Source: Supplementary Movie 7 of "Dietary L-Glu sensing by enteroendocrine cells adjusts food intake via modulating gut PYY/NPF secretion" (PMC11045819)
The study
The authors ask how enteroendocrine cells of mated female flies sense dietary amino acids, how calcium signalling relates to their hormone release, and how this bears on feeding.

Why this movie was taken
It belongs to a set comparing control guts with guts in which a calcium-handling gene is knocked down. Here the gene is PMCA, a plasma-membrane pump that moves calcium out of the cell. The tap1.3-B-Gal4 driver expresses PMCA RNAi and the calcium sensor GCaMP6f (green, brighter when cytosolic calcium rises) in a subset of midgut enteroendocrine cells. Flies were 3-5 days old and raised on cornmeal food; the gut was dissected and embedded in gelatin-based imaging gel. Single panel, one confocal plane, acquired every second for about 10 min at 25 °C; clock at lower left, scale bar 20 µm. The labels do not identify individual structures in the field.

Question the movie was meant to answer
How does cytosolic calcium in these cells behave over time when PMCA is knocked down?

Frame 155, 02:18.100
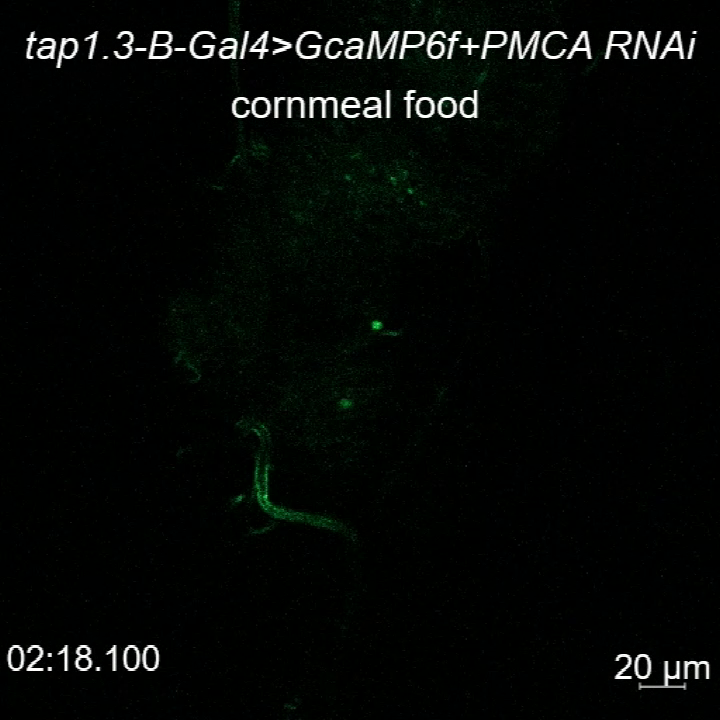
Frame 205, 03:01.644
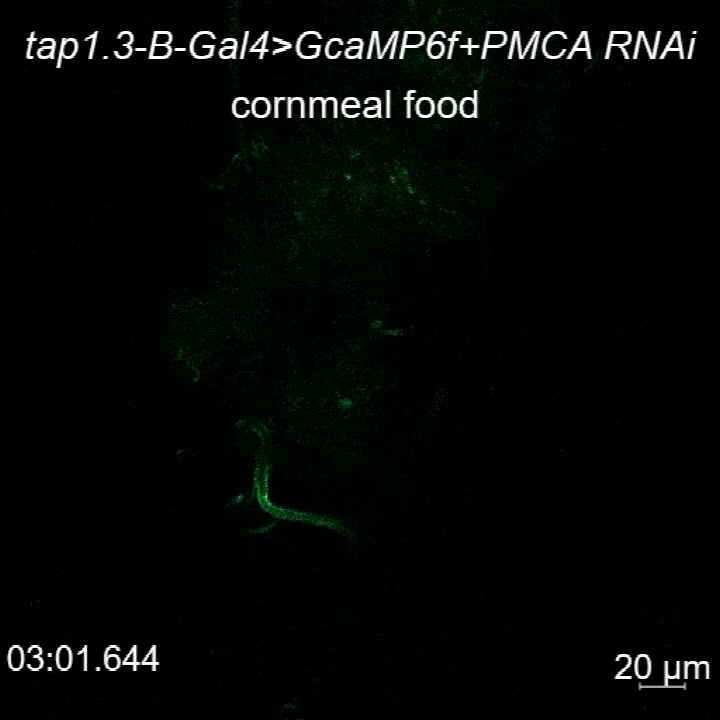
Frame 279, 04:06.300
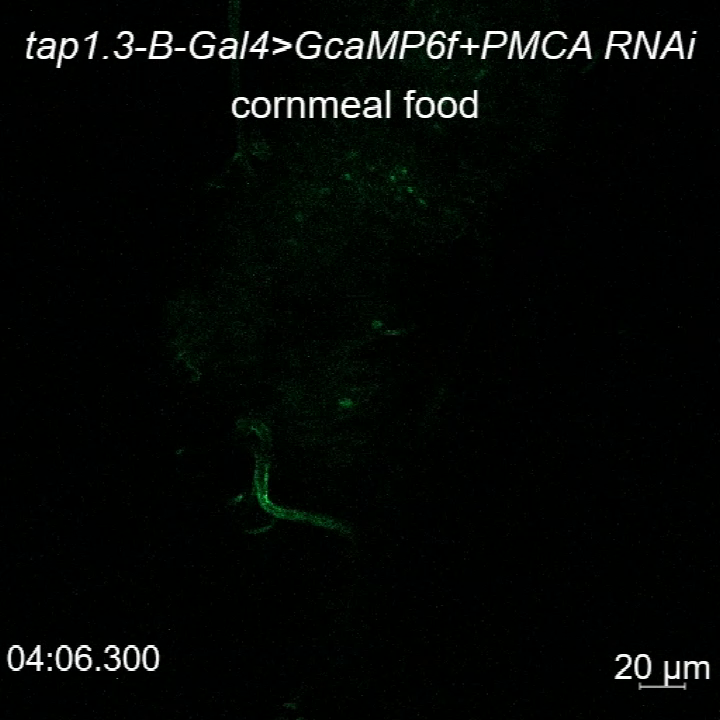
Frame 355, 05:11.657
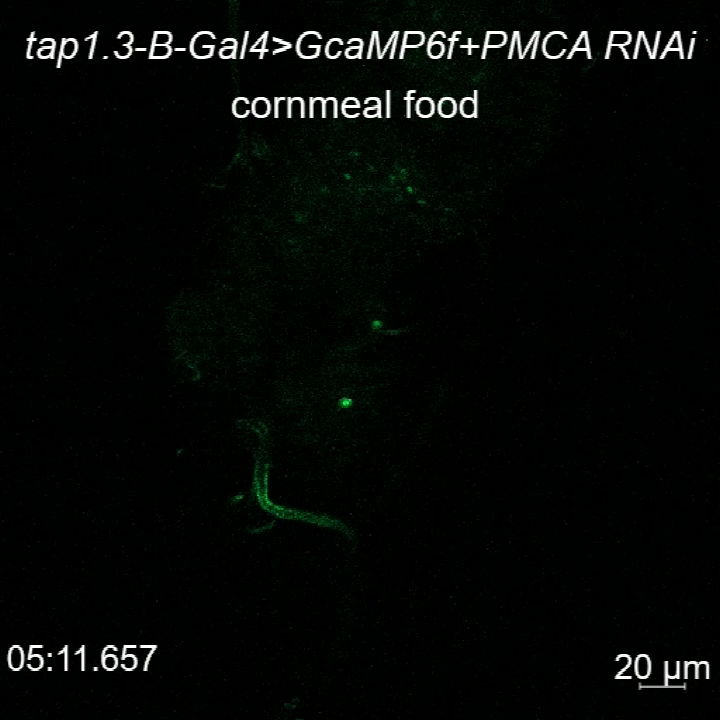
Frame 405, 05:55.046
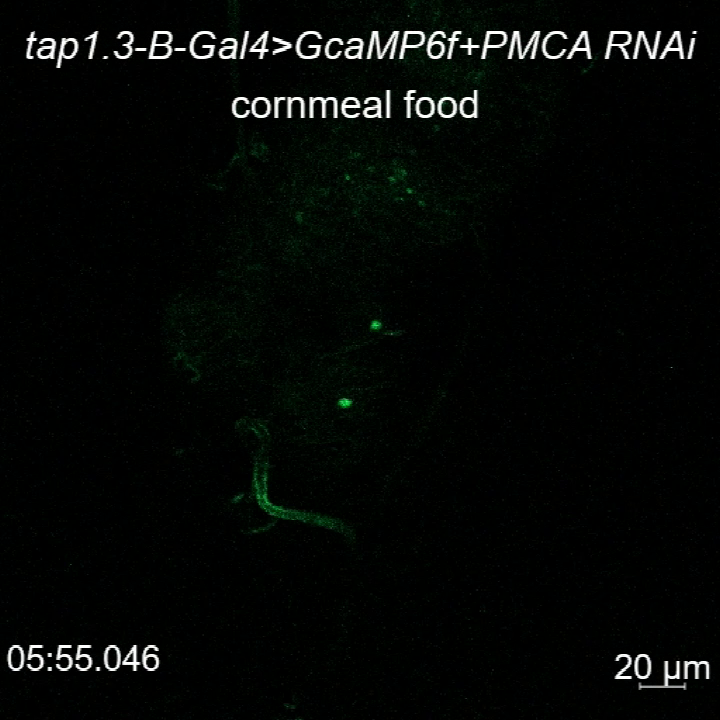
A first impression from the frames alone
With PMCA knocked down, calcium makes rare, minute-scale high phases instead of brief flashes. Seen: the further cell brightens gradually from about 01:28 to 02:00, fades by about 03:00, and repeats this with a peak near 05:43. The cell near the trachea is high from about 04:50 to 06:16. Notes on the matched control gut describe flashes of about 4-22 s that peak in 4-9 s. Inference: weaker plasma-membrane export should slow recovery, but it does not simply predict slower onset or fewer events. Raised resting calcium that partly inactivates regenerative ER release, or slow entry without release, would explain both. This is the main result here, but it rests on two cells in one gut.

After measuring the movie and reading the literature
Blocking a calcium pump slows gut-cell calcium flashes
In one fly gut with less of a pump that expels calcium, two hormone cells show one or two calcium rises of about one to two minutes in ten minutes, while control cells flash abruptly; the paper already reports fewer peaks and plots such broad ones, and only one of the two cells rises more slowly than every control event measured.

Hormone cells in the fly gut normally signal with calcium flashes. With the calcium-expelling pump knocked down, the first reader saw slow, rare high phases. In the pixels this holds for 2 of 2 bright cells in the single gut filmed. The further cell is high for 49 and 53 s, each 20-80% rise taking about 48 s; the cell near the trachea is high for 114 s but rises in about 9 s. Position and size are steady and pixels unsaturated, so focus and drift do not explain it. New images arrive only about every 4.4 s, which hides brief flashes but cannot create minute-long swells.

The tests that would establish cause cannot be run: there is one PMCA movie, no red marker in it and no calibrated calcium. One prediction of the proposed mechanism was not met: uncalibrated baselines of the two cells (33, 47) lie within those of attp and cornmeal control cells (10-53).

Against controls, length alone does not separate genotypes, since one cornmeal control cell stays high up to 87 s. Onset does better. Measured identically, 25 of 27 attp events and 14 of 16 cornmeal events rise within about 5 s, against 35 s and 18 s in the knockdown. But one attp event also takes 18 s, stim-knockdown events reach 23 s, the attp gut moves at many onsets, and control cells are partly display-saturated, which can sharpen upstrokes. So gradual onset beyond the controls rests on one cell.

The paper already gives the main result: PMCA knockdown lowers peak frequency in 16 cells and again in 19 cells normalised to a red marker. Its Fig. 4e heat map has two adjacent rows whose events match these cells' timing within about a quarter of a minute, so they are probably plotted there. Other knockdown rows are permanently high, silent, or show shorter events, and IP3R knockdown also gives broad ones. The reviewers asked about this variability and the authors speculated. Methods count peaks only; I found no description of rise time or width.

Slower clearance is the likely reason for fewer, longer events, consistent with pump kinetics setting signal shape elsewhere. Why an onset should slow, through raised resting calcium as in PC12 cells, slow entry, or something else, is untested. The finding is real and mostly in the source; the small unstated residue is one cell's slow upstroke, which needs many cells at the original one-second sampling.

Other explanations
1. Cell-to-cell differences unrelated to PMCA (30%). For: 2 cells, 1 gut; a cornmeal control cell high up to 87 s; B's onset matched by one attp event. Against: 39 of 43 attp and cornmeal events rise within one or two images, none reaches A's 35 s.
2. Preparation recovery or run-down (7%). For: both PMCA cells and all five L-Glu cells start high and decay; A and B correlate, r=0.58. Against: later phases at 1.6-2.4 and 4.8-6.7 min.
3. Fast flashes fused by sparse images (4%). For: short events unresolved. Against: no returns towards baseline inside high phases; control flashes separate at the same spacing.
4. Focus or movement in this movie (4%). For: slow dimming, weak correlation with gut. Against: steady position and radius, unaffected process; the paper's tdTomato-normalised set also has few events. In the attp control, however, movement cannot be fully separated from onset.

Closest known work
Nearest: PMC11045819 (source, opened): same driver and knockdown, fewer PMCA peaks, broad events plotted; shape not quantified or discussed.
PMC11234650 (opened in passages): introduction cites work where pump isoform sets signal shape (fast PMCA2b quick recovery, slow PMCA4b slow oscillatory signals); same idea, other cells, no fly knockdown.
PMC12341962 (opened in passages): thin spikes turn to broad oscillations in HEK293 STIM1/2-knockout cells, and blocking membrane fluxes abolishes broad spikes; same shape class, different lesion, and it does not simply support export loss broadening spikes.
PMC3965406 (opened in passages): PMCA2/3 loss raises resting calcium in PC12 cells; no oscillation shapes.
PMC9450890 (opened; abstract only matched): enteroendocrine single-cell oscillations in fly gut; no PMCA manipulation seen.
PMC4282566 (abstract only): PMCA inhibitor slows calcium recovery in fly larval neurons.
Left as new: only the undescribed gradual upstroke, in 1 of 2 cells.

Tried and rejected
Focus, drift, saturation, bleaching as cause of the PMCA swings. Puncta cluster as active cells: no such phases. Width as the distinguishing feature: rejected (87 s in a cornmeal cell). Lower peak height in PMCA: rejected, controls are display-saturated. Largest-single-step comparison: kept only as support, since saturation and gut movement affect controls. Raised baseline: not found. SERCA runs in a check are noise from thresholding flat traces. Stim traces least reliable (drift to 32 px).

